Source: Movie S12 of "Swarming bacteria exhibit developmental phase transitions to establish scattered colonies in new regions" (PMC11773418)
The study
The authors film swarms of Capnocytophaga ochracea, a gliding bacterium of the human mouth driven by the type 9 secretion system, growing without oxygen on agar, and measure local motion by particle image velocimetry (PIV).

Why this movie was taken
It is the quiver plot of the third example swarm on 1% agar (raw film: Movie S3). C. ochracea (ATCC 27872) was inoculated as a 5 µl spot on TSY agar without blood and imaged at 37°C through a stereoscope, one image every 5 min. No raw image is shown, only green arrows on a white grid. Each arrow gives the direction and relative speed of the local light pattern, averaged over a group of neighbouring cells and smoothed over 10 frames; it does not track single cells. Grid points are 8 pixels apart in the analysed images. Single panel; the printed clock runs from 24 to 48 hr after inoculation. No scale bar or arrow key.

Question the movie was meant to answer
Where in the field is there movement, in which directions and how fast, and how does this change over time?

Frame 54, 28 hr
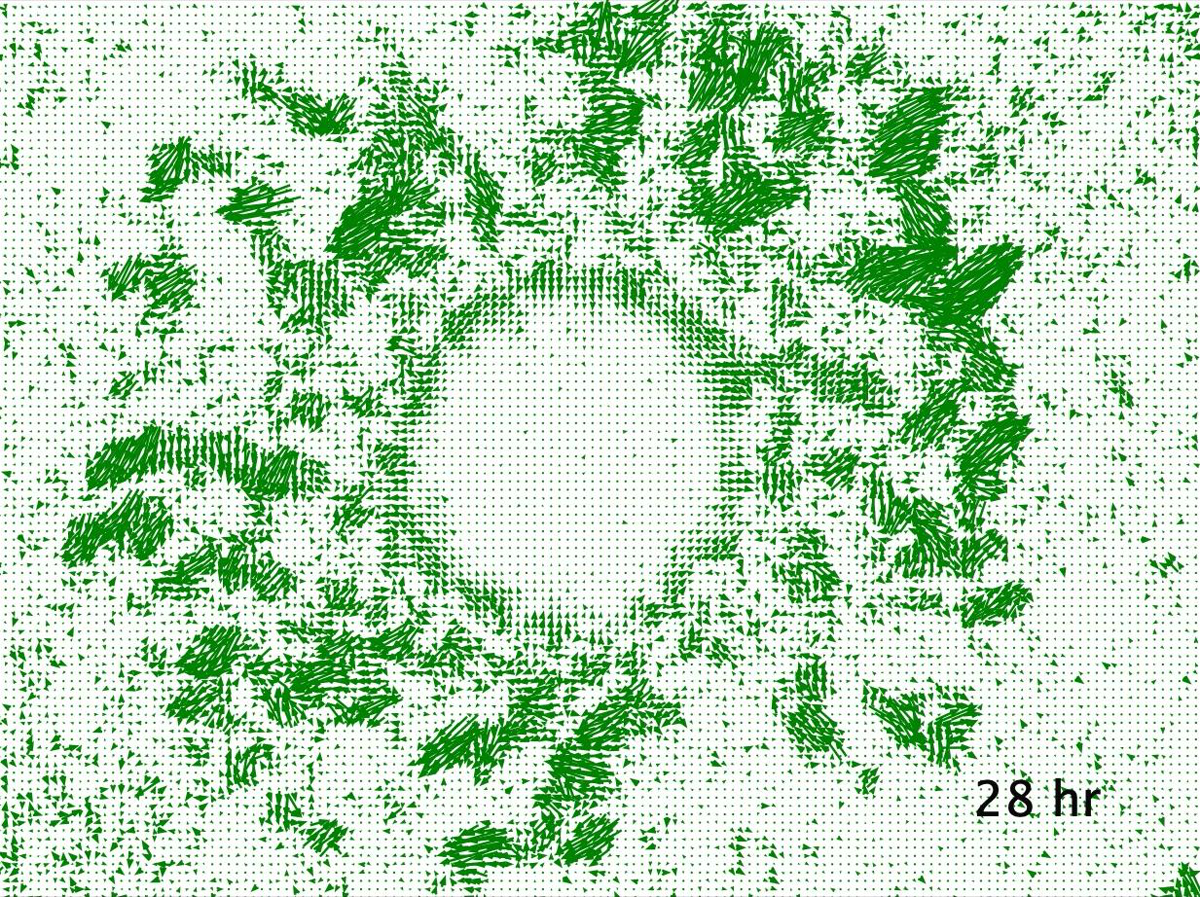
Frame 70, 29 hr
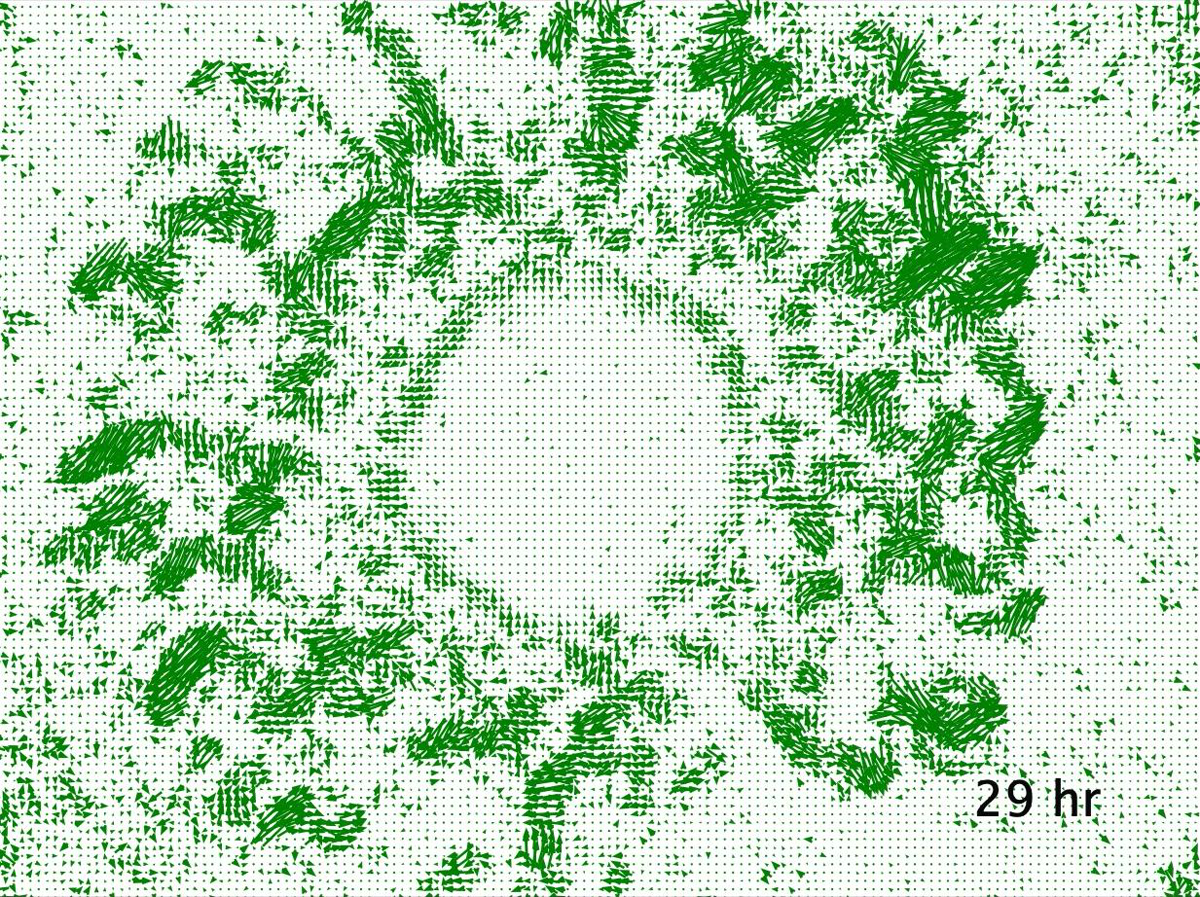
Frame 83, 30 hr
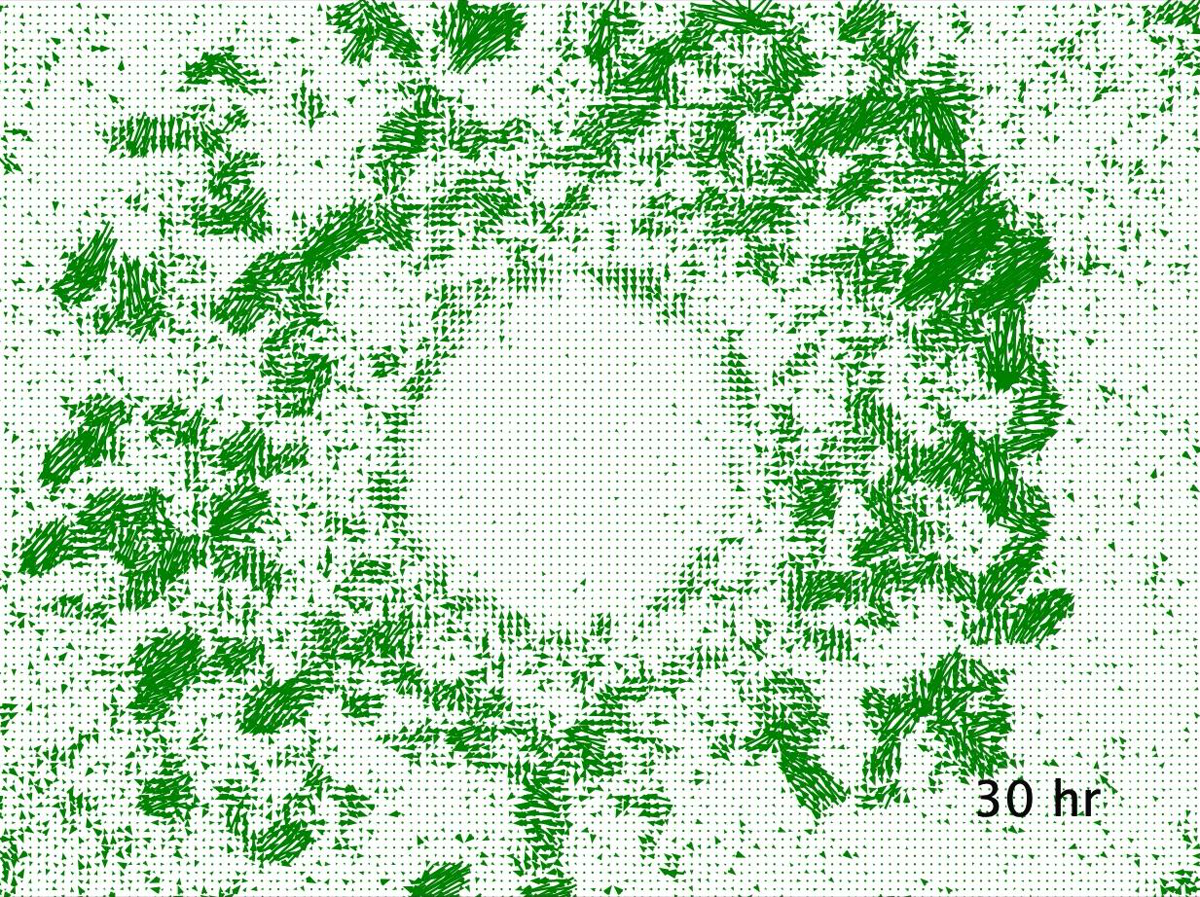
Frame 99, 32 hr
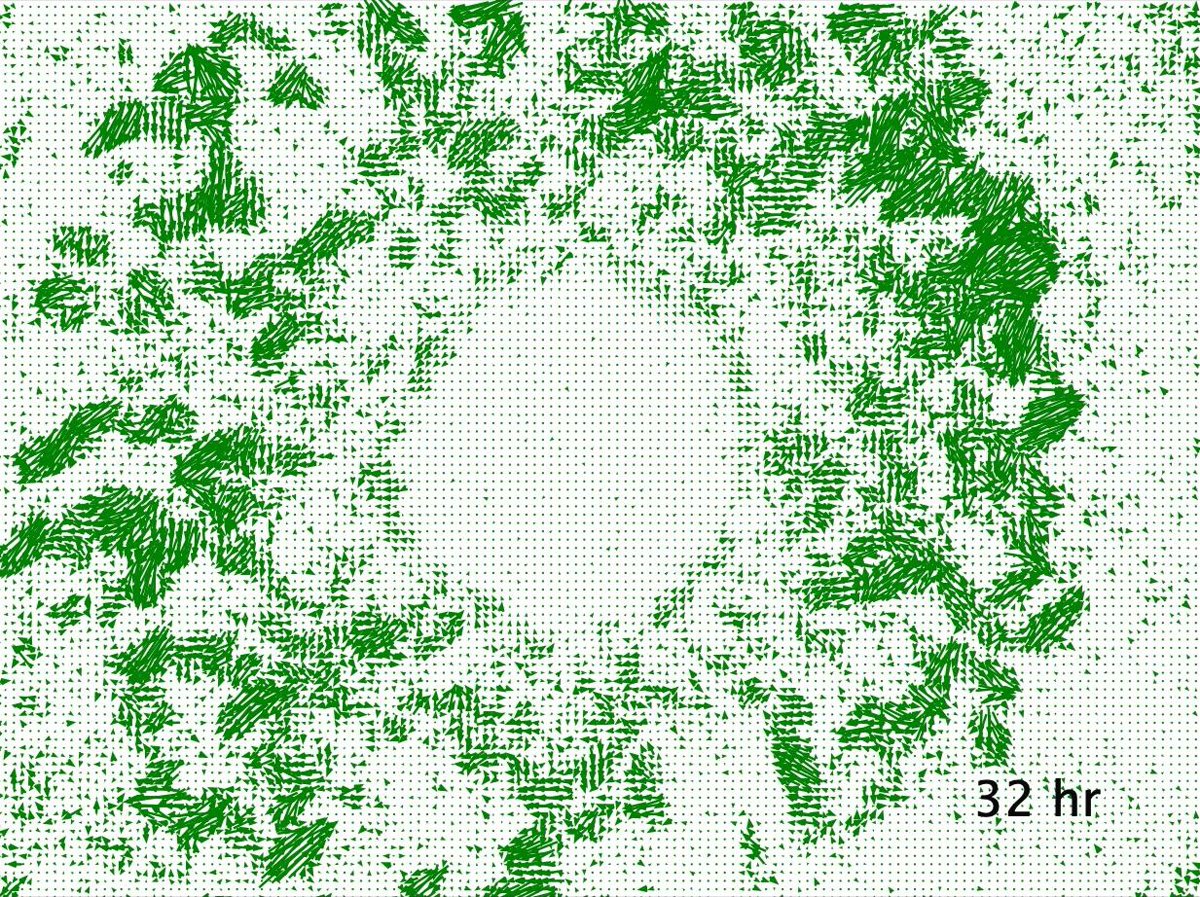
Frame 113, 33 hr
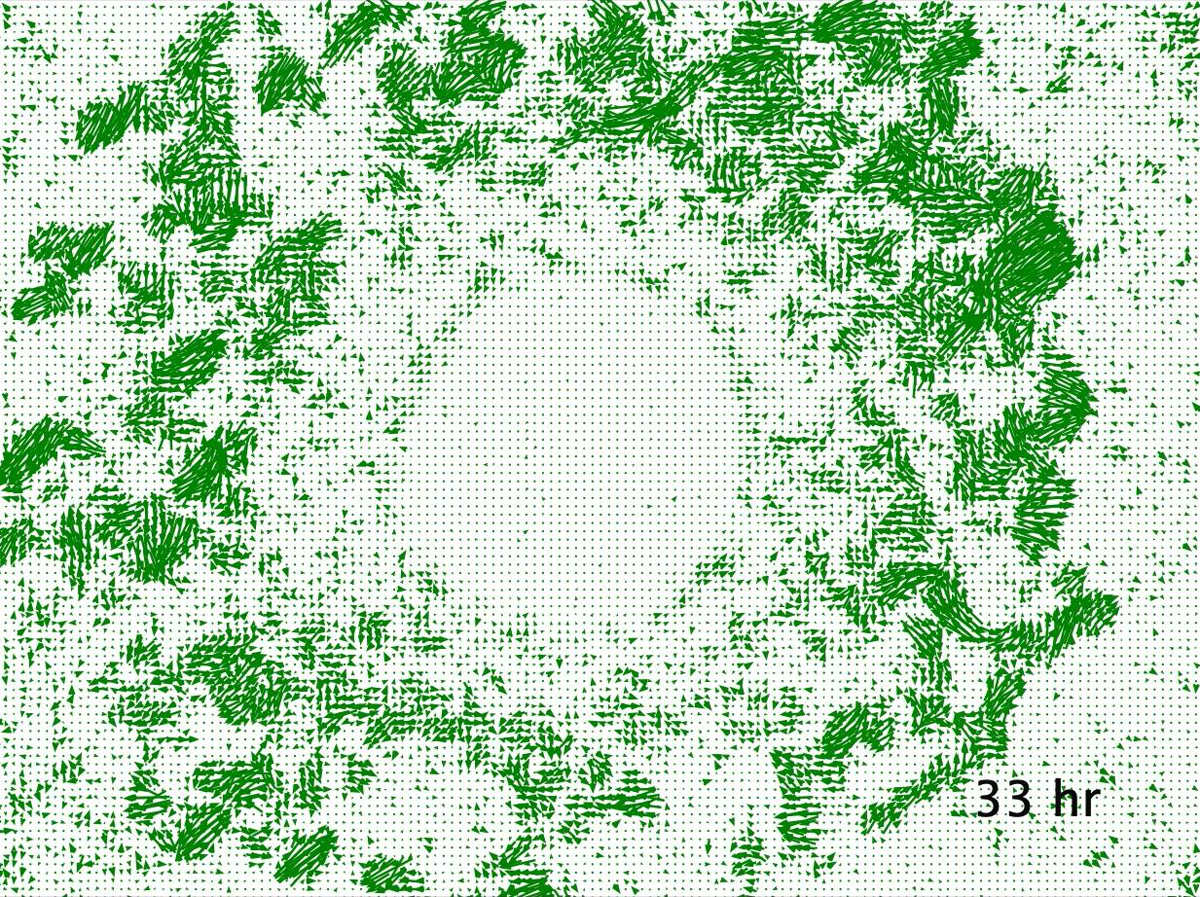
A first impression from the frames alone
A shutdown front overtakes the swarm front and narrows the motile belt to a thin rim. Seen: the arrow-poor centre grows from the original spot at 28 hr to nearly the whole field by 48 hr, while the right front advances much less. Its inner border is fairly smooth and rounded (frames 181-241), although the outer front is lobed. Notes from the raw film report bright clumps accumulating in the quiet zone, so texture is available to PIV. Inference: cells stop collective movement some time after the front passes, or when a diffusing factor (nutrient depletion, acid, drying, a density signal) crosses a threshold. A smooth inner border behind a lobed front favours a diffusing or time-since-arrival cause over one set by each lobe. The background does not mention a travelling switch from swarming to settled mounds.

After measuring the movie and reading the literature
A rounded stopping border spreads through the swarm
In three of three filmed swarms of a gliding mouth bacterium, collective motion faded outward from the starting spot while the bacteria left behind kept getting brighter; what triggers the stop was not tested.

The trigger of the stop is untested, and one of three swarms disagrees with a colony-wide cause. What is seen is firmer. In Movie S12 the quiet centre grows steadily. Its border moves out at about 17 px/h against 11 for the outer front, is faster in 14 of 15 sectors, and is rounder (SD 15-20 against 55-58 px at two thresholds; 34 against 52 at the strictest). The right belt narrows from about 250 to 100 px, the late values biased low by the field edge. 'Overtakes' is wrong as far as these data go: lobes still move at 48 h, and the paper's Fig. 1B shows 1% swarms growing to 168 h.

PIV could go blind over static clumps. Differencing the raw films, which cancels static texture and steady growth, shows the same loss over 6-8 h after the stop in three of three swarms. Motion fades gradually; single-cell gliding is unresolved. Static contrast keeps rising afterwards in all three, levelling off in S12 after about 5 h. That cells stay and grow is my inference.

What orders the stop? In S12 it follows distance from the inoculum (R2 0.73), not arrival (0.21). I tested the regression on simulated swarms. A fixed local timer, even with 4 h of error in arrival, gives at most 0.75 h per 100 px; S12 gives 4.3. S10 also matches a distance-ordered world. S11 does not: with a neighbour's arrival as instrument, one hour later arrival means 0.97 h later stop, as a timer predicts. The instrument is weak in S12 and S10. So distance ordering holds in two of three swarms. The smooth inner border is clear only in S12, and in S11 the border is not reliably faster than the front. Brighter points did not stop earlier in any swarm, which does not support the paper's density rule, though brightness is a coarse proxy. Depletion, acid, signal, drying and colony age cannot be separated.

The paper already reports motile and nonmotile regions and a slow centre by 40 h, and draws the quiet centre in Figs 2, S5, S6 and S8, the last two being this swarm. It does not measure the border or test its timing in the parts I read; S7 and S9 were read as legends only. The nearest other paper opened, PMC9200279, describes a nonmotile centre growing radially behind a swarming Bacillus front. What is left as new is the measured border in a T9SS glider and its distance-ordered timing in two of three swarms: a modest new case of a known kind.

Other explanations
1) PIV blinded by bright static clumps: raw differencing at 1 h and 2 h lags falls toward noise after the stop in 3 of 3. About 10% as sole cause; fast gliding by single cells below this resolution is not excluded. 2) Fixed timer since arrival: against it, S12 and S10 and S12 durations of 3 to 15 h; for it, S11 (arrival 0.97 by instrument, 0.39-0.75 by regression). About 15% as the general rule. 3) Local density threshold (the paper's model): within rings, brighter points do not stop earlier in any of 3 swarms (rank correlation -0.01 to +0.40), and Fig. S10 shows slow groups at nearly every brightness by 48 h. Brightness is a coarse proxy in uneven light; about 15%. 4) Starvation with complete growth arrest: continued brightening argues against it, but S12 levels off about 5 h after the stop, which fits partial depletion. 5) Whole-plate decline: activity drops everywhere after 40 h, but stop times are ordered by radius from 29 to 46 h. 6) Display scaling or dim corners: raw films show the same fall; edge arrow noise is real early in S12.

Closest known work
PMC11773418 (source, opened): same quiet centre, motile periphery and later microcolonies, described qualitatively; no border kinetics. PMC9200279 (opened, passages; nearest other paper): B. subtilis swarm with an active front and a nonmotile centre that 'grows radially as well' as the colony expands; differs in being flagellar, a biofilm of nucleated aggregates, with distance from the centre read as time. What is left as new: the measured border and the test of stop time against radius and arrival in a T9SS glider. Not opened (search results only): PMC5296600 (B. subtilis swarmers leave quiescent descendants), PMC10686836 (space-time transcriptomics of a swarm), PMC7963483 (swarm to biofilm under a drug gradient), PMC8481357 (motile microcolonies of F. johnsoniae). Searches in checks found no measured stopping border in Capnocytophaga; they cover titles and abstracts only.

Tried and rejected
Constant-duration timer: rejected in S12 even allowing 4 h of arrival error, disfavoured in S10, favoured by the instrument test in S11. Smooth inner border as a general rule: fails in S11 and is weak in S10. Inner border faster than the front as a general rule: fails in S11 at the strictest threshold (6 of 16 sectors). Earlier stop at brighter points: not seen. Linear versus square-root border motion: fits equal. First raw-film script crashed after S3 and was rerun. The S11 right-flank raw panel is dominated by the printed clock and was not used. Lag-3 raw differencing was near noise. No splice or repeat in S12.

